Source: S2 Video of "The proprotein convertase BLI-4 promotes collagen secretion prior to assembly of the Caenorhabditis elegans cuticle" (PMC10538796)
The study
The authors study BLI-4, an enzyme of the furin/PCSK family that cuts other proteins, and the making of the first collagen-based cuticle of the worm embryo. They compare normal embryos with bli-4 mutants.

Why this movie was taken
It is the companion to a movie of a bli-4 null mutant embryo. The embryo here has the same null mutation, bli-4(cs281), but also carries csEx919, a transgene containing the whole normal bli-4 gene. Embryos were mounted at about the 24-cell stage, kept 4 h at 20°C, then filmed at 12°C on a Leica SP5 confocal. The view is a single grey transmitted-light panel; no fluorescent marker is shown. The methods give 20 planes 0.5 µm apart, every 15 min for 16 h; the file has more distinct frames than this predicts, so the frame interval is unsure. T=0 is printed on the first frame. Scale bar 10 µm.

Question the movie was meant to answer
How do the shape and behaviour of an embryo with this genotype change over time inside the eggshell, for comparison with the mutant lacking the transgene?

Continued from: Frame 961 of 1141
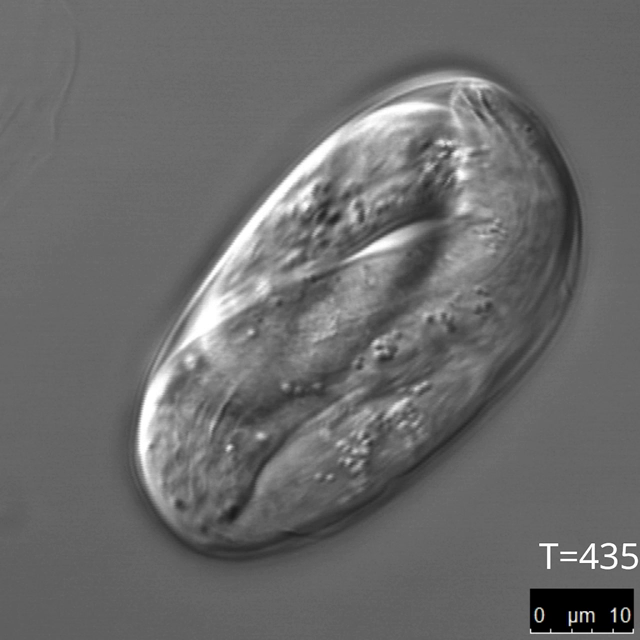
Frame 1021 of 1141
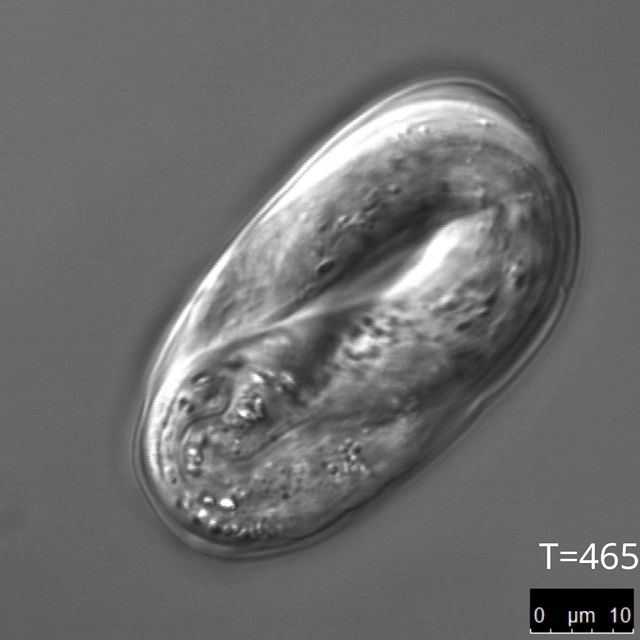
The embryo refolds twice more, most likely by body-wall muscle, and stays long and flexible with no visible bulging or shortening. At T=450 a granule-rich length, probably intestine, curves in an S across a smoother, finely lined length and turns sharply near one eggshell pole. By T=465 the crossing has opened into two arms along a cleft, and the body stands about 2 µm off the opposite pole.

On the outer side of the tight T=450 bend, a narrow band carries a few ladder-like marks about 0.75 µm apart. They resemble those at T=375 and again lie where tissue should be stretched, but so short a row supports my early-annuli guess only weakly. Muscle structure or granules remain possible, and the marks are not evident at T=465.

At T=465 a thin winding line runs among bright, refractile granules near the bend. It may be the gut lumen among storage granules, or a boundary between overlapping folds. The outline of the egg envelopes also shows one shallow kink along its side, where it was smooth at T=450; the moving body may be starting to deform its covering.

Keeping a slender shape through such sharp bending fits transgene rescue, but cuticle remains unconfirmed.

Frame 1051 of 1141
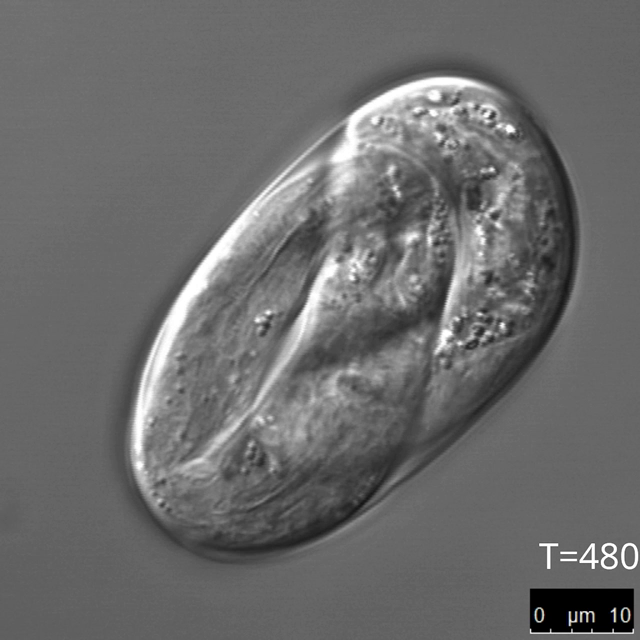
The embryo has refolded once more, most likely by body-wall muscle, and now packs three lengths side by side. In one jump, the two arms of T=465 give way to a granule-rich length that wraps around and refills the eggshell pole it had left, a middle length and a smoother outer arm. Each is roughly 11-13 µm across, so the return of this arrangement supports a long, folded body, but not further narrowing.

Refractile granules, probably intestinal stores, fill the wrapping length and stop sharply at an oblique boundary with smooth tissue. That could be the end of the gut, or simply another fold overlapping it.

A fine lengthwise line in the smooth arm, with faint cross-marks beside it, may be a lateral epidermal border or ridge; an internal lumen is also possible. The marks are too weak to confirm annuli.

The slender form and unbroken surface remain consistent with transgene rescue, though cuticle is still unidentified.

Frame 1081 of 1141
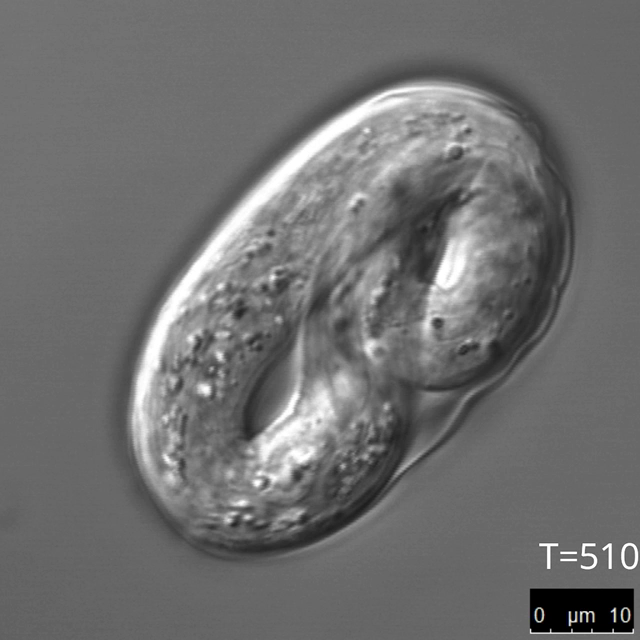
The embryo may be nearing hatching, because the eggshell, smooth at T=480, becomes wavy on one side by T=495 and sags into the notch between two rounded body folds. In other *C. elegans* embryos the secreted protease HCH-1 is needed to digest the outer eggshell (PMC2824743), and a softened shell can deform as the worm pushes. The shallow kink at T=465 lay on the same side and may have been an early sign. An inner envelope buckling or osmotic change could look similar, and no opening is visible.

In the same jump the three packed lengths give way to a looping body around two fluid-filled gaps, most likely through muscle. Tight bending without visible bulging or shortening still fits transgene rescue, though cuticle remains unidentified. The blunt, rounded segment beside the notch could be a fold or the head.

The clock reaches 510 while the image is still the T=495 view, so this says nothing about stillness. The pace is also notable: 1.5- to two-fold took about 30 min here, close to the roughly 26 min reported for worms kept at 20°C (PMC12608371), whereas a *Q*10 near 2.8, found for early embryonic cell cycles (PMC12394406), predicts more than twice that at 12°C, so the printed clock or the temperature is uncertain.

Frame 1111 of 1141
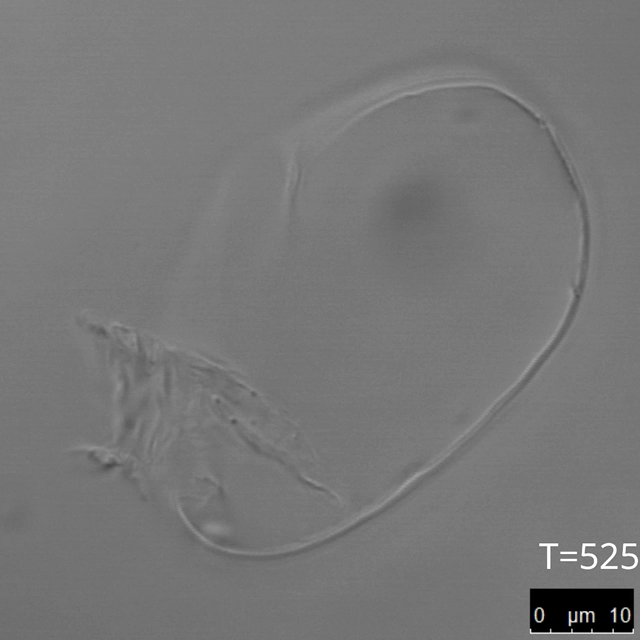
The worm has hatched: by T=525 it has left the field, leaving a thin shell torn open at one pole, with crumpled membranes, probably inner envelope or shell fragments, trailing from the tear. At T=510 it was still coiled inside, and the shell was rounder, about 53 by 37 µm against 55 by 33 µm at T=0, and still wavy on one side, which supports my view that softening came before escape. In other embryos, secreted enzymes weaken the shell and body movements break it; the break itself falls between views.

The T=510 view also shows a mature gut. A refractile T-shaped mark is probably the grinder in the pharyngeal terminal bulb, and a winding lumen runs through granule-rich intestine. A smooth, clear, round profile about 6.5 µm across sits inside the coil; it is probably the tail or another length leaving the plane, but a shed vesicle or a local bleb cannot be excluded.

Staying slender until hatching and then escaping fits transgene rescue; at the same clock the companion mutant is still inside its shell and barely moves. The larva's shape outside is unseen, so shape-holding by its cuticle without the shell's confinement remains untested.

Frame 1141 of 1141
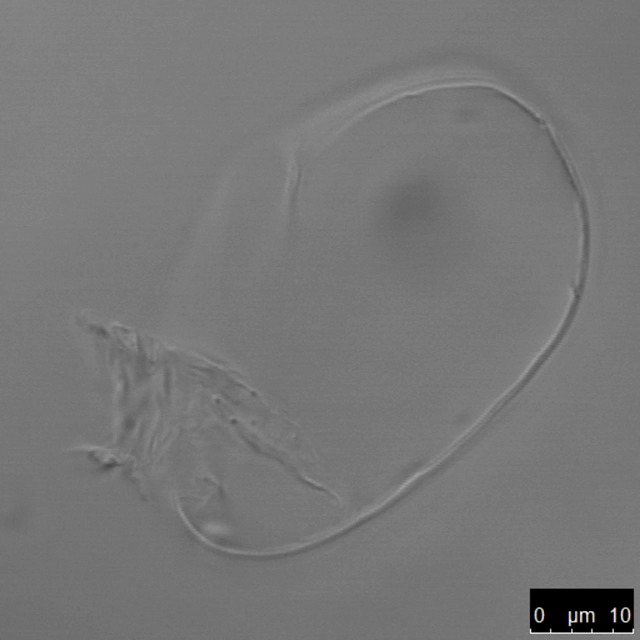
The worm remains gone, and the empty, torn eggshell with its crumpled membranes does not change. This is the same T=525 view held to the movie's end, with the printed clock simply disappearing, so it adds no evidence about the larva's later movement or survival.

Over the whole movie, this embryo elongated, kept a long, folded body through repeated posture changes, and left its shell between T=510 and T=525. The companion mutant, with the same null allele but no array, also elongated to two-fold or beyond and moved at first. It then settled by about T=315 into one blunt, two-armed posture, later developed a large vacuole-like space in its thick arm, and was still in its shell at T=660. The two therefore share early elongation and part later, around the time cuticle would be taking over the shape. That fits csEx919 supplying enough BLI-4, probably by restoring the secretion of cuticle collagens such as SQT-3 and DPY-17, which needs their furin-type cleavage site and BLI-4 (PMC11920829). The movie shows neither the protease, its cuts nor a confirmed cuticle, and one embryo cannot show how often rescue works.

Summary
The embryo changed from a folded ball of cells into a long worm and left its eggshell. At T=0 (clock presumably in minutes) it was past the comma stage; it reached about 1.5-fold near T=30, 1.75-fold at T=45 and two-fold around T=60. In other embryos, epidermal actomyosin drives this early lengthening. Muscle pulling on the epidermis then drives the later part, while an apical matrix spreads the force and a collagen cuticle finally holds the shape.

From T=75 the posture differed at nearly every view, most likely through muscle, though no twitch was seen directly. Three body lengths packed side by side at T=330 support growth well past two-fold. A probable pharyngeal bulb appeared at T=315 and a probable grinder at T=510. Between T=60 and T=510 the body bent sharply without visible rupture, lasting shortening or clear bulging; one clear round profile at T=510 is unexplained. The shell was wavy by T=495, and the worm was gone by T=525, leaving a torn shell. No molecule was labelled, so these mechanisms come from other work.

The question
The movie answers the question clearly for gross shape: this embryo elongates (frames 61-301), folds and refolds as a slender worm (361-1081), and exits between T=510 and T=525 (frame 1111).

Beside its companion it also supports rescue. The mutant without csEx919 elongates at first too, and its authors label it two-fold at T=45 and three-fold at T=60. It keeps moving until about T=300, then settles into one short, two-armed posture with a head arm about 17 µm thick. Its successive views become much alike (correlation 0.7-0.9 from T=360, against 0.4-0.75 in the embryo with the array), and it is still in its shell at T=660. So *bli-4* seems dispensable for early elongation but needed to stay long and mobile and to hatch. This agrees with work showing that BLI-4 is needed to secrete cuticle collagens (PMC11920829) and that initial DPY-7 secretion is severely reduced in *bli-4(cs281)* embryos (PMC13225626).

Limits remain. Length was never measured, because the body crossed planes. The movie shows neither BLI-4, collagen cleavage nor a confirmed cuticle, and not the larva after hatching, when its cuticle must hold shape without the shell. One embryo cannot give a rescue frequency.

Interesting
1. Ladder-like marks about 0.7-0.85 µm apart appeared at T=375, T=390 and T=450, on the outer side of bends. The clearest row was finer and more even than rows of granules here and in the companion mutant, but it lay slightly beneath the outline. They could be early annuli, furrows in the earlier matrix, muscle structure or lined-up granules. My confidence in annuli is low. Imaging tagged furrow collagens with actin and muscle markers, with and without csEx919, would separate these.

2. The shell sagged into a notch between body folds by T=495, before the worm left, after a shallow kink on the same side at T=465. This suggests enzymatic softening before mechanical escape; I am moderately sure of the deformation, less of its cause. Filming every few seconds with a labelled shell, in paralysed and moving embryos, could separate softening from pushing.

3. Granules formed a band about 3 µm thick beneath the surface at T=285, whereas in the T=435 plane they lay in sparse clusters. Epidermal granules may be consumed, moved or secreted, but another tissue or plane could explain the difference. My confidence is low. Epidermal membrane, lysosome and lipid markers, followed through full stacks, would test this.

